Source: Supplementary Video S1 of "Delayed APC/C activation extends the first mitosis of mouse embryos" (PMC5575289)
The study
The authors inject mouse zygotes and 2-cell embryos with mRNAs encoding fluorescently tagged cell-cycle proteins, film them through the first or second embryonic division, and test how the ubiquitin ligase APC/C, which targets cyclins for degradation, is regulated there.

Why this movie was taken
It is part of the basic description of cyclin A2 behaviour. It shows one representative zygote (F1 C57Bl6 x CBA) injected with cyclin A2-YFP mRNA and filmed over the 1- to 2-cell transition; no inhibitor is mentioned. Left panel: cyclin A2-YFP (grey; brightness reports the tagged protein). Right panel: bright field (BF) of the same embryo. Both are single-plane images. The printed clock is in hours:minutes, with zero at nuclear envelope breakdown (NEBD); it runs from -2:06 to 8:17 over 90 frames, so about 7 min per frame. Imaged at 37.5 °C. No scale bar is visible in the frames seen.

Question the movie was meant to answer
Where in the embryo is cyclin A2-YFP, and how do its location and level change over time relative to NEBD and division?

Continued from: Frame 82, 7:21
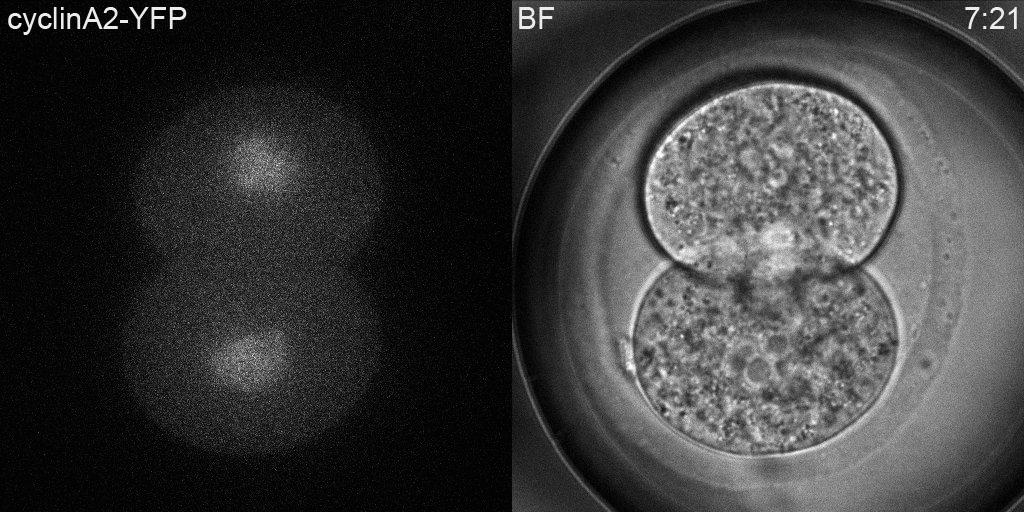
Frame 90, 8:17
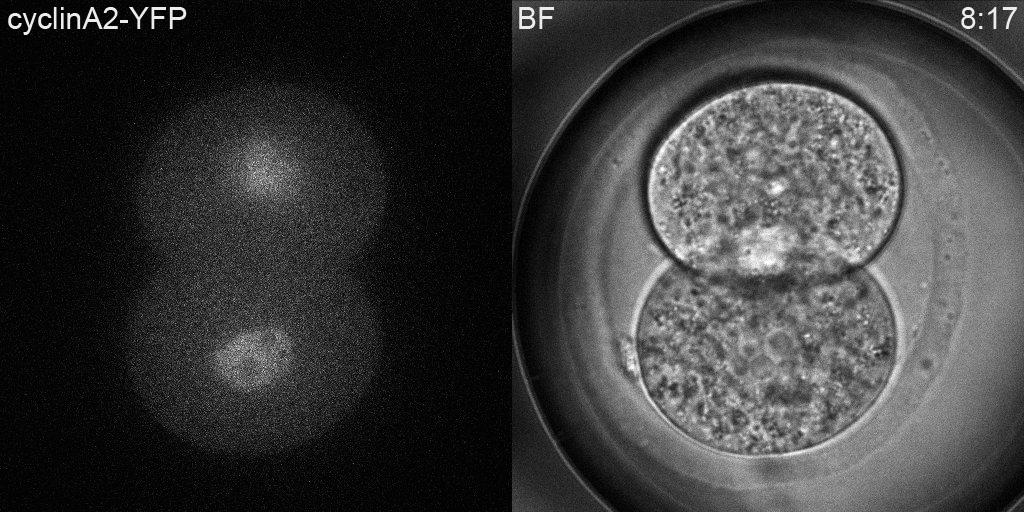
Both daughters remain in interphase and keep cyclin A2 in intact nuclei, about six hours after cleavage. The second daughter's nucleus gains a crisp edge between 7:42 and 8:17, and a round cyclin-poor gap becomes clear inside it by 8:10. Rounded profiles at the same place in bright field fit nucleolus precursor bodies, extending the parallel with the first daughter. Because this sharpening tracks focus, the nucleus's slight brightening need not mean more cyclin. The first daughter's nucleus grows blurrier and is similarly bright, probably still moving out of plane.

The cytoplasm gains a further 10–15% since 7:21, close to its earlier pace, so net accumulation continues and destruction has not caught up. In other work the mouse 2-cell stage has a short S phase and a long G2, so these cells are probably in late S or G2, though DNA is unlabelled.

Overall, cyclin A2 is nuclear before NEBD, disperses at NEBD, starts to disappear about half an hour later and is mostly lost before cleavage. It begins to recover within about half an hour of cleavage, and rebuilt nuclei then concentrate it. That timing fits APC/C-driven destruction but does not test it directly.

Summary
The embryo sets cyclin A2 level by synthesis against destruction, and its location by nuclear import and envelope integrity. From -2:06 to about -0:42, the zygote concentrates cyclin A2-YFP in both pronuclei while the signal rises by some 10–30%. One pronucleus starts dimming by about -0:35 to -0:28, the other only after -0:21, and their cyclin mixes into the cytoplasm by 0:00, as the envelopes break down. The level then holds for about half an hour. From 0:35 cyclin A2 falls throughout the cell at an increasing fractional rate, to three quarters by 1:10 and one third by 1:45, before the zygote elongates at 1:59 and furrows at 2:06. APC/C-Cdc20 is the likely agent, but it is not tested here. Cyclin A2 bottoms out at about 2:20, near one sixth, and then climbs steadily in both daughters. One daughter's rebuilt nucleus concentrates it, hinted at from 2:55 and plain by 3:16–3:23. The sister's nucleus, first a diffuse glow at about 4:47–5:01, is distinct by 7:00–7:21. The cytoplasm passes its NEBD level before 7:21, and at 8:17 both daughters remain in interphase, still accumulating.

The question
Cyclin A2-YFP is mainly concentrated in the pronuclei before NEBD, at about four times the cytoplasmic level. It becomes nearly uniform at NEBD (0:00–0:07), with no visible spindle enrichment, stays level until 0:28, then declines through mitosis to about one sixth at cleavage (2:06) and shortly after. Recovery starts in the cytoplasm of both daughters (2:34–2:48), and the protein then concentrates in daughter nuclei (2:55–8:17), reaching about three times the cytoplasm.

The movie answers clearly for location and for the order of loss before division. It answers partly for level: the relative changes are large and consistent, but a single plane misses out-of-focus nuclei, only one embryo is shown, and mRNA-driven expression may not match endogenous cyclin A2. In the study's companion zygote, cyclin B1-YFP also falls and recovers but stays nearly even between nucleus and cytoplasm in interphase, so the nuclear concentration belongs to cyclin A2 rather than to the YFP tag.

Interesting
1. The pronuclei lose cyclin A2 before their outlines vanish, and one leads the other by about 15 minutes. Early pore leakage or faster export could explain this. The asymmetry is fairly certain, since the edge stays sharp; its cause is not. In the companion zygote cyclin B1 is concentrating in the pronuclei at -0:15, so envelopes can still sustain import near that time, which leans slightly toward export. Co-imaging an inert nuclear-import reporter and labelled lamin, with and without export inhibitor, would separate them.

2. Cyclin A2 waits about half an hour after NEBD before it falls, although in human cells APC/C targets it in prometaphase, about 30 minutes ahead of cyclin B1 (PMC6712056). APC/C may become active late in the first mitosis, or overexpressed cyclin may saturate it. In the companion zygote cyclin B1 also holds until 0:30, which fits a late start for APC/C as a whole, though different embryos sampled every 15 minutes cannot rank the two cyclins. The delay is clear, the cause a guess. mRNA dose series, a tagged endogenous allele, a destruction-resistant mutant, and comparison with the second mitosis under checkpoint inhibition would test this.

3. Cyclin A2 recovers within about half an hour of cleavage, before any nucleus visibly imports it, and at a steady pace. The destruction active in mitosis seems to weaken soon after exit, leaving little sign of a long cyclin-free phase, as expected if the 2-cell stage has a short G1. I am confident in the recovery, less in its cause, because heavy mRNA-driven translation could overwhelm remaining APC/C. Volumetric imaging with a stable co-injected reporter, a replication marker, and Cdh1 depletion or acute proteasome inhibition would help.

